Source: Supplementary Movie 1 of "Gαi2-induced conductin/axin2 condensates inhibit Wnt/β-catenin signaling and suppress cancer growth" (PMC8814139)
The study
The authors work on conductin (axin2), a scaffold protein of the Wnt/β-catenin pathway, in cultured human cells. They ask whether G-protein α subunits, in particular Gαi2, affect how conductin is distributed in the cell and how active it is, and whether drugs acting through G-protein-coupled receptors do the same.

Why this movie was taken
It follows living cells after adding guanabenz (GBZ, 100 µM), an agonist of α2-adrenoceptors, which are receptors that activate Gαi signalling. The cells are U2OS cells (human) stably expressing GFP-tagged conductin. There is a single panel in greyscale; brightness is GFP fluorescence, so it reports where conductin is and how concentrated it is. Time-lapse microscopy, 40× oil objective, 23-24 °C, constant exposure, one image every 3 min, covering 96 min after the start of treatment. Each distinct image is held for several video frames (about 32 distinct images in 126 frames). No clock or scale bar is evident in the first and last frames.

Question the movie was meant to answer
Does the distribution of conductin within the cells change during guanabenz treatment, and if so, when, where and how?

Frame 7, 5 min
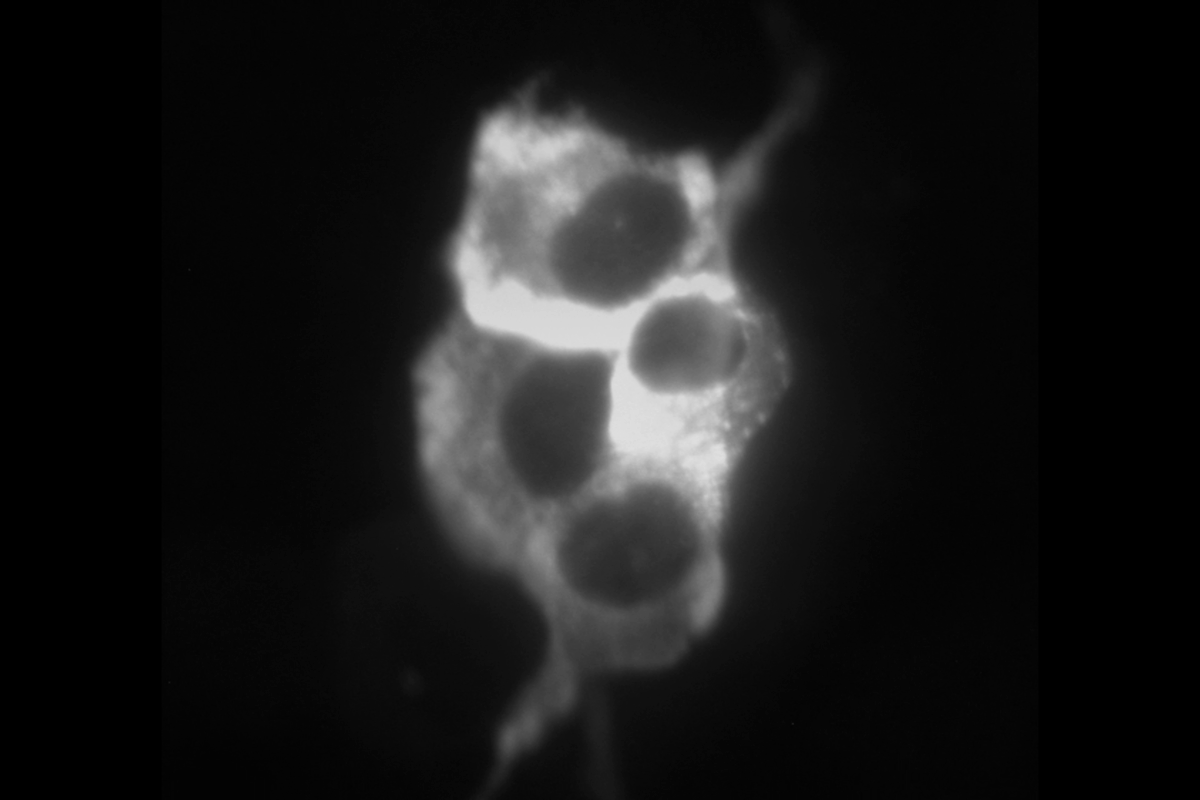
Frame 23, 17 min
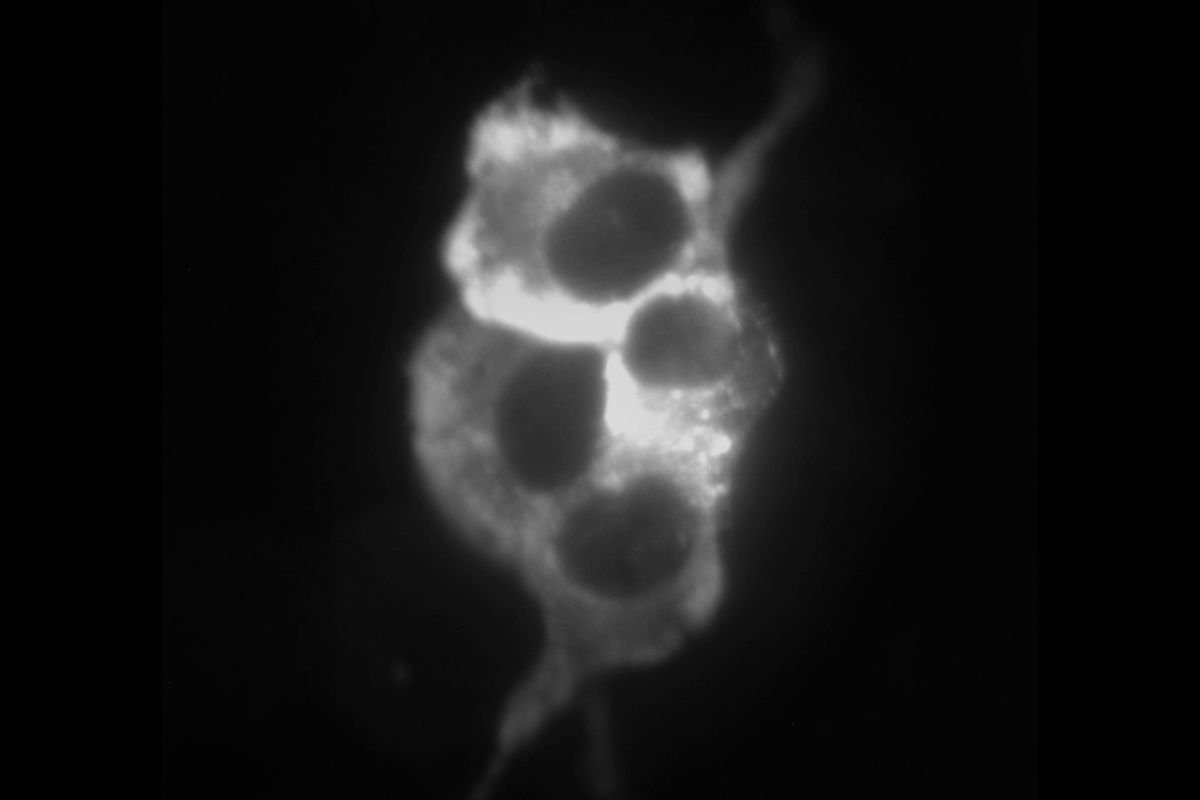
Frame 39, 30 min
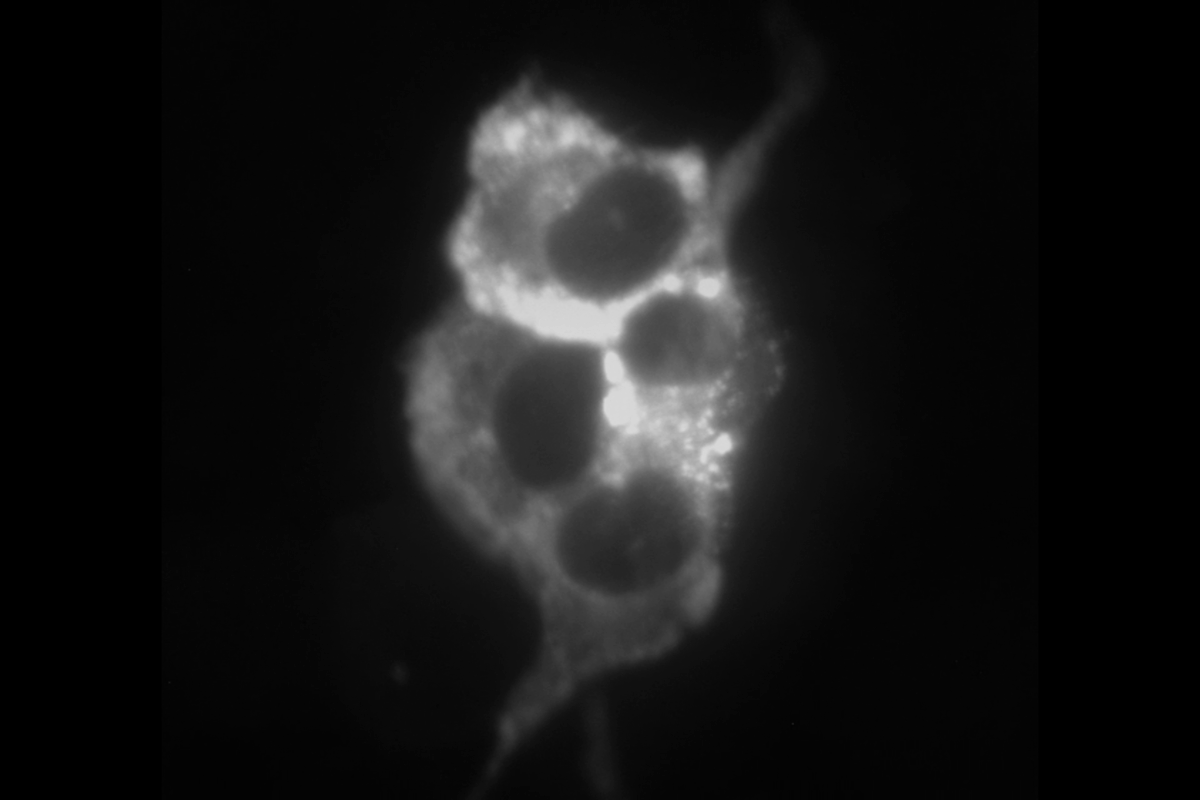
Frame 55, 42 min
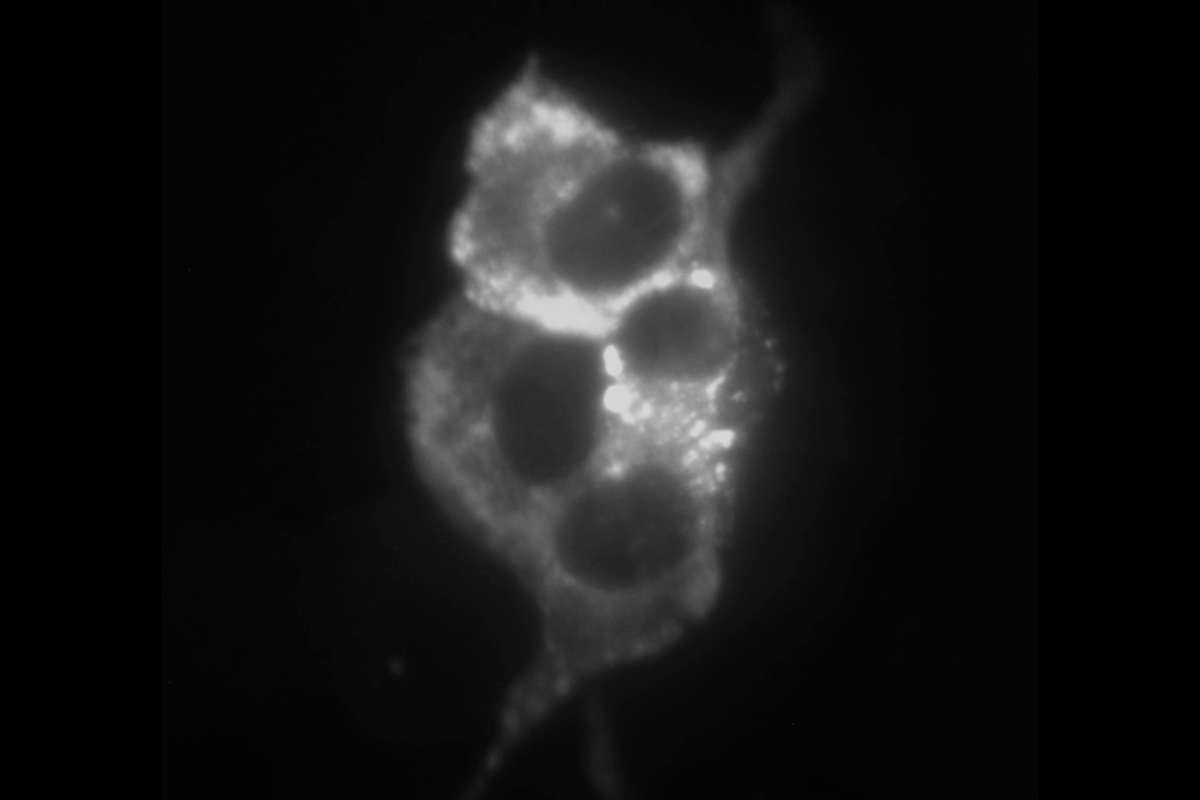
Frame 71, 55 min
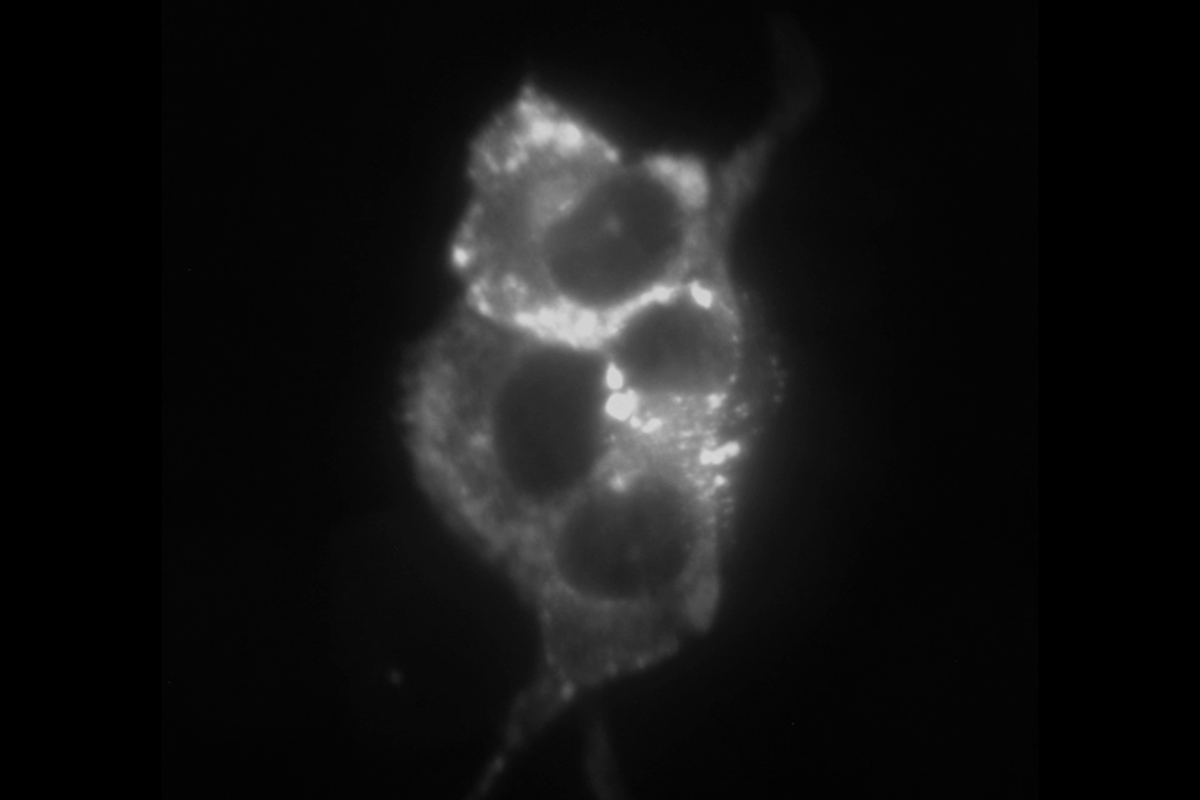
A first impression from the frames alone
Condensation advances through a cell as an outside-in front, leaving a shrinking bright core at the cell contact. Seen: in the central cell, grains start at the free outer side and the last smooth zone lies against the left cell. In the upper cell, the band breaks up from its outer end and its last smooth core shrinks to a compact body at the junction by 61-68 min. Two cells show the same polarity at different times. Inference: assembly could start where a membrane-derived Gαi signal is strong relative to conductin, or polymerization could spread from nucleated regions. The densest region converting last is opposite to a simple prediction that the most concentrated protein assembles first. Saturation and thickness may hide early grains in the core.

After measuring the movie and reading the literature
Grains appear early near cell edges, no front
In cells given guanabenz, conductin grains lie nearer the outer edge than expected in three of four cells, as the paper already reports, but a front moving inward shows in only one cell and depends on the detection setting, and the shrinking bright core is largely the outline of overexposed pixels.

Conductin is a Wnt-pathway scaffold that can gather into grains. The first reader saw graining advance inward through two cells, with the densest region at the cell contact converting last. The decisive test, unsaturated imaging of that region, cannot be run: both cores are overexposed, and the paper has no second movie or untreated control movie.

The core does shrink in both cells, from 8347 to 702 px in 42 min and from 7252 to 343 px in 66 min. This is not evidence of unconverted protein. The left cell, unsaturated and nearly grain-free until 48 min, gives the same kind of shrinking patch when clipped artificially, 11413 to 445 px by 48 min, retreating toward its free side. A fading cell seen through a clip level is enough.

An edge preference is real. Grains lie nearer the outline than cytoplasm does in 3 of 4 cells; the left cell shows none. A front needs more: grains should appear deeper with time. That holds in 1 of 4 cells, the central one, at the highest detection threshold only (39 to 57 px); at the middle threshold there is no progression, and the upper and lower cells hardly change. Early weak spots in the upper and left cells are deep, which also counts against a front.

Within the central cell, at matched brightness, texture at 36 min rises from 1.5-1.8% inside to 5.2% at the free side and evens out by 90 min. The contact body's edge sharpens 20-30 min after an outer condensate's. So a lag exists there, though the zone that lags most is one step in from the contact, and thickness or blur may contribute. In the band the free end leads the next segment, but the three segments nearest the junction show no order.

The paper already states that condensation often starts close to plasma membranes, citing this movie and a figure that appears to be a crop of its left and lower cells. Its panel 12e shows a high-concentration area developing strong grains early, against a general densest-last rule. The cause is untested: no Gαi or cAMP signal was imaged, and cooling alone produces condensates in this line.

Conclusion: edge-favoured condensation is seen in 3 of 4 cells and already reported. The travelling front is supported in at most one cell, and the shrinking smooth core is mainly a saturation contour. Unsaturated optical sections with a volume marker would settle what remains.

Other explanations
Real outside-in assembly from a membrane Gαi signal, about 13%. For: edge bias in 3 of 4 cells; central-cell order. Against: no deepening in 3 of 4 cells, no bias in the left cell, early weak deep spots in the upper and left cells. Needs a Gαi or cAMP readout; cannot be run.

Polymerization spreading from nucleated regions, about 4%. For: the free end of the band precedes the next segment by roughly 20 min. Against: no order in the three segments beyond, and separate early condensates elsewhere in the same cell.

All apparent order is optical (clipping, thickness, blur), grains simultaneous everywhere, about 8%. For: checks. Against: the brightness-matched difference, about 3-fold between free and inner bins at 36 min, though brightness matching does not remove blur.

Cooling or pre-existing condensates rather than guanabenz: a separate question, not separable here. For: grains at the central cell's outer side in the first images; untreated cells of this line show condensates in about 8-17% of cells at 23-24 °C and about 90% at 4 °C (read from the plot). Against: the same panel shows more with guanabenz. It would not by itself explain an edge bias.

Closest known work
PMC8814139 (source; opened) is nearest: same movie, membrane-proximal initiation and, separately, initiation at high concentration. Left as new: only a possible inner lag within the central cell, and the count that edge bias holds in 3 of 4 cells. PMC6751202 (opened, passages): conductin aggregon and puncta; no live spatial order in passages read. PMC5249069 (opened, passages): AXIN2-dependent degradasomes form in under 0.5 h in live SW480 cells under a tankyrase inhibitor, reported by GFP-TNKS1; per-cell counts only. Not opened, abstract openings only: PMC5154497 (membrane-associated Drosophila Axin), PMC12467959 (review, membranes as nucleation platforms).

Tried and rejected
Spot counts in core boxes: clipping hides peaks. Exit-aligned pooled texture (2.6% at exit, 3.5% 24 min later): includes cell edges and the clip boundary. Band CV with edges included rose first at the junction, opposite to the claim; with eroded masks it did not, so it is not used. Contact-body edge gradients before 24 min: merged patches. The eroded band mask also omits pixels near clipped spots, so it undercounts bright condensates at the junction. Registration corrected drift up to about 29 px; focus change cannot be excluded. Distances are to the outline of the cluster, not to cell-cell membranes, so membrane proximity at contacts is untested.

